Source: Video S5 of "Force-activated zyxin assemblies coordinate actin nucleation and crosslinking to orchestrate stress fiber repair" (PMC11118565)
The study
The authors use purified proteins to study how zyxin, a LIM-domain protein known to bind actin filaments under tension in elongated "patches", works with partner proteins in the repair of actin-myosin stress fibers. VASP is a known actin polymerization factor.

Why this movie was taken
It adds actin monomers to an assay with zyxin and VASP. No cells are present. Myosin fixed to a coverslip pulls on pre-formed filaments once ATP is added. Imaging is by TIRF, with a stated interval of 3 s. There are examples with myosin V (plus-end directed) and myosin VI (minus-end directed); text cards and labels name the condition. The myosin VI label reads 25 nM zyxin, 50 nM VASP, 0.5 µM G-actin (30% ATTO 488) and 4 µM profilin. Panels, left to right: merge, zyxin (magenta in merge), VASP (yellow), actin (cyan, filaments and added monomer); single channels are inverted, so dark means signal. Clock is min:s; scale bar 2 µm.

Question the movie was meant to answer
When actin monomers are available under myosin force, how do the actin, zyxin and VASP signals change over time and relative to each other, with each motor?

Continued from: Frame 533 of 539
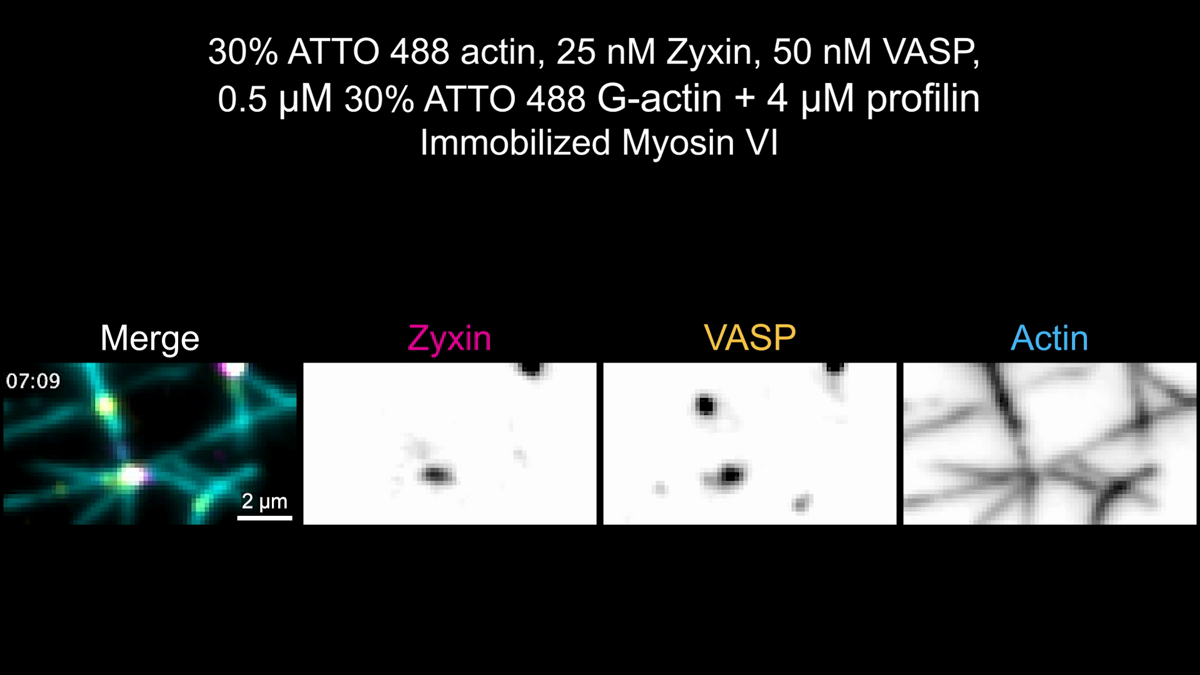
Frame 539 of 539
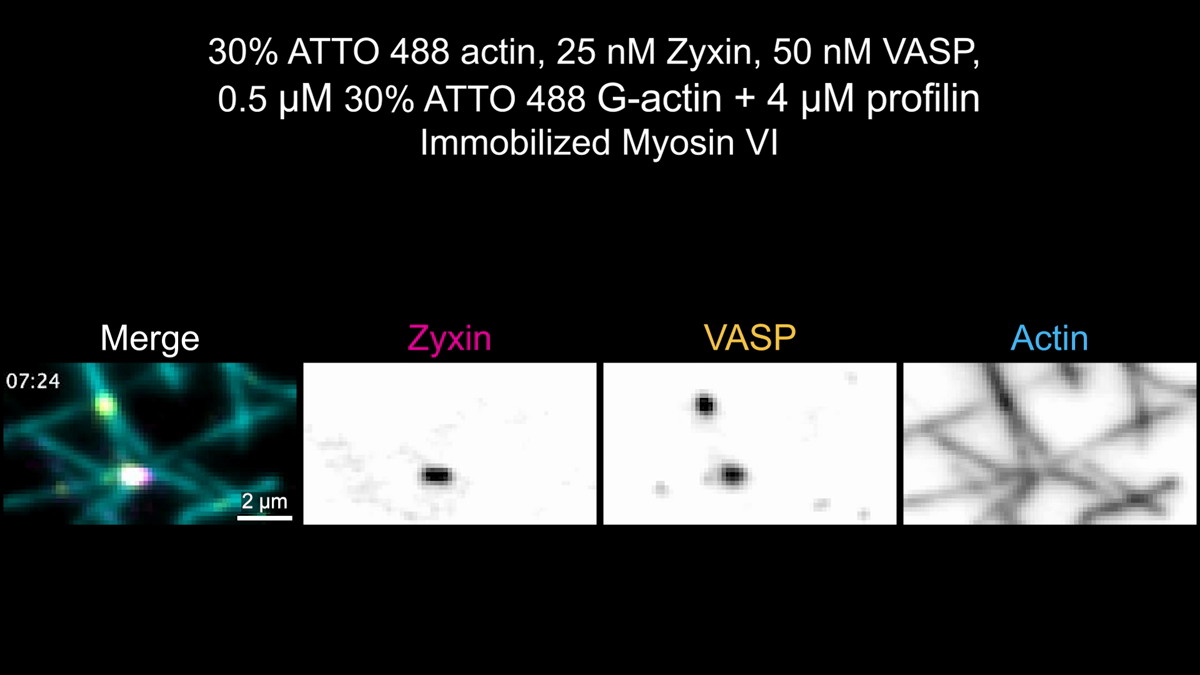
The myosin VI patch keeps its zyxin to the end while its filaments rearrange around it. Zyxin is stronger again at 07:12 and remains so at 07:24, within its earlier range, so it fluctuates on a scale of seconds without being lost. VASP also persists there. A new oblique arm joins the patch by 07:12, and by 07:24 the base of the upper link forks beside the patch, probably as motors pull bundled filaments apart. The VASP cluster on that link stays put without zyxin, so it gives no sign of maturing into a patch.

The second patch, at the field edge, loses zyxin and VASP together between 07:21 and 07:24, consistent with transport out of view or abrupt disassembly.

Across both motors, zyxin–VASP patches outlast individual arms. With myosin V, arms that lengthen from an attached base are compatible with assembly and extrusion, but the largest actin gains came in sudden steps. With myosin VI, visible capture and sliding make new growth harder to isolate.

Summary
Surface-bound myosins move and probably strain actin filaments. Compact zyxin–VASP patches hold some of these filaments together, while VASP probably elongates their barbed ends with profilin-actin. With myosin V, a patch was present at 00:00. Arms lengthened from it and broke away, one at 02:00 just after a 3 s flash of zyxin and VASP on it, and the cycle repeated to about 09:00. Actin gathered at the patch twice before new arms emerged (05:03–06:12, 06:57–08:06). At 09:42–09:45 an incoming bundle joined and actin rose abruptly; VASP and then zyxin spread along it, doubling the zyxin area by 10:30. The patch kept this actin to 13:24.

With myosin VI, a patch was again present at 00:00. Its longest arm arrived within about 6 s and left by 01:12. Actin reloaded by about 02:10, was joined by a wedge at 02:48, and was discharged by 03:21. The patch then captured gliding filaments (04:03, 04:45), and another brought its own VASP cluster at 05:18. Zyxin persisted to 07:24 but swung about twofold. With both motors, actin on the surface outside the patch rose severalfold.

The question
The movie answers this partly. With both motors, actin at the patch rises and falls repeatedly and VASP fluctuates quickly. With myosin V zyxin is the steadiest signal, but with myosin VI it halves (01:48–02:24) while actin rises, and grows (06:00–06:18) while actin disperses. VASP and actin are only loosely coupled: uncorrelated in the first 9.5 min of myosin V, with VASP falling before actin at 06:27–06:42 and both jumping at 06:57–07:03. Arms that lengthen from an attached base with myosin V (frames 91–217) are the best support for assembly with extrusion, but the largest gains took 3–6 s and look like capture. With myosin VI, capture and sliding confound growth (frames 429–499).

The authors' recording without monomer (Video S2) helps: its surface actin roughly halves in 75 s as filaments fragment, whereas here it rises, consistent with net assembly. That field is larger and bleaching may contribute. In its close-ups zyxin precedes VASP and the patches vanish within about 100 s. Here the main patches pre-exist, monomer and filaments share a label and displays saturate, so nucleation is unproven, and one field per motor cannot establish a motor difference.

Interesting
First, the zyxin patch outlasts its filaments, for over 13 min with myosin V, staying compact at 06:45 when little actin lies over it; the patches in the Video S2 close-ups last less than 2 min. Assembly or monomer may stabilise it, or it may be a condensate-like scaffold. The persistence is clear, the cause uncertain and the examples were selected. Photobleaching zyxin, and severing the actin with gelsolin or cofilin, would test this.

Second, VASP and then zyxin spread along a dense bundle after it joined (myosin V, 09:42–10:30). Newly crosslinked, loaded actin might create zyxin sites and so feed back on the patch. I have low confidence in the cause, because this happened once. Blocking ATP after the actin builds up would separate force from actin amount, and capping barbed ends would exclude growth.

Third, a VASP cluster without detectable zyxin led a filament in at about 0.4 µm/s (myosin VI, 05:15–05:18), then stayed on the link without becoming a patch. VASP may ride barbed ends and crosslink on contact. The movement is clear, the end's polarity inferred. Polarity-marked filaments and an EVH2-mutant VASP would test it.

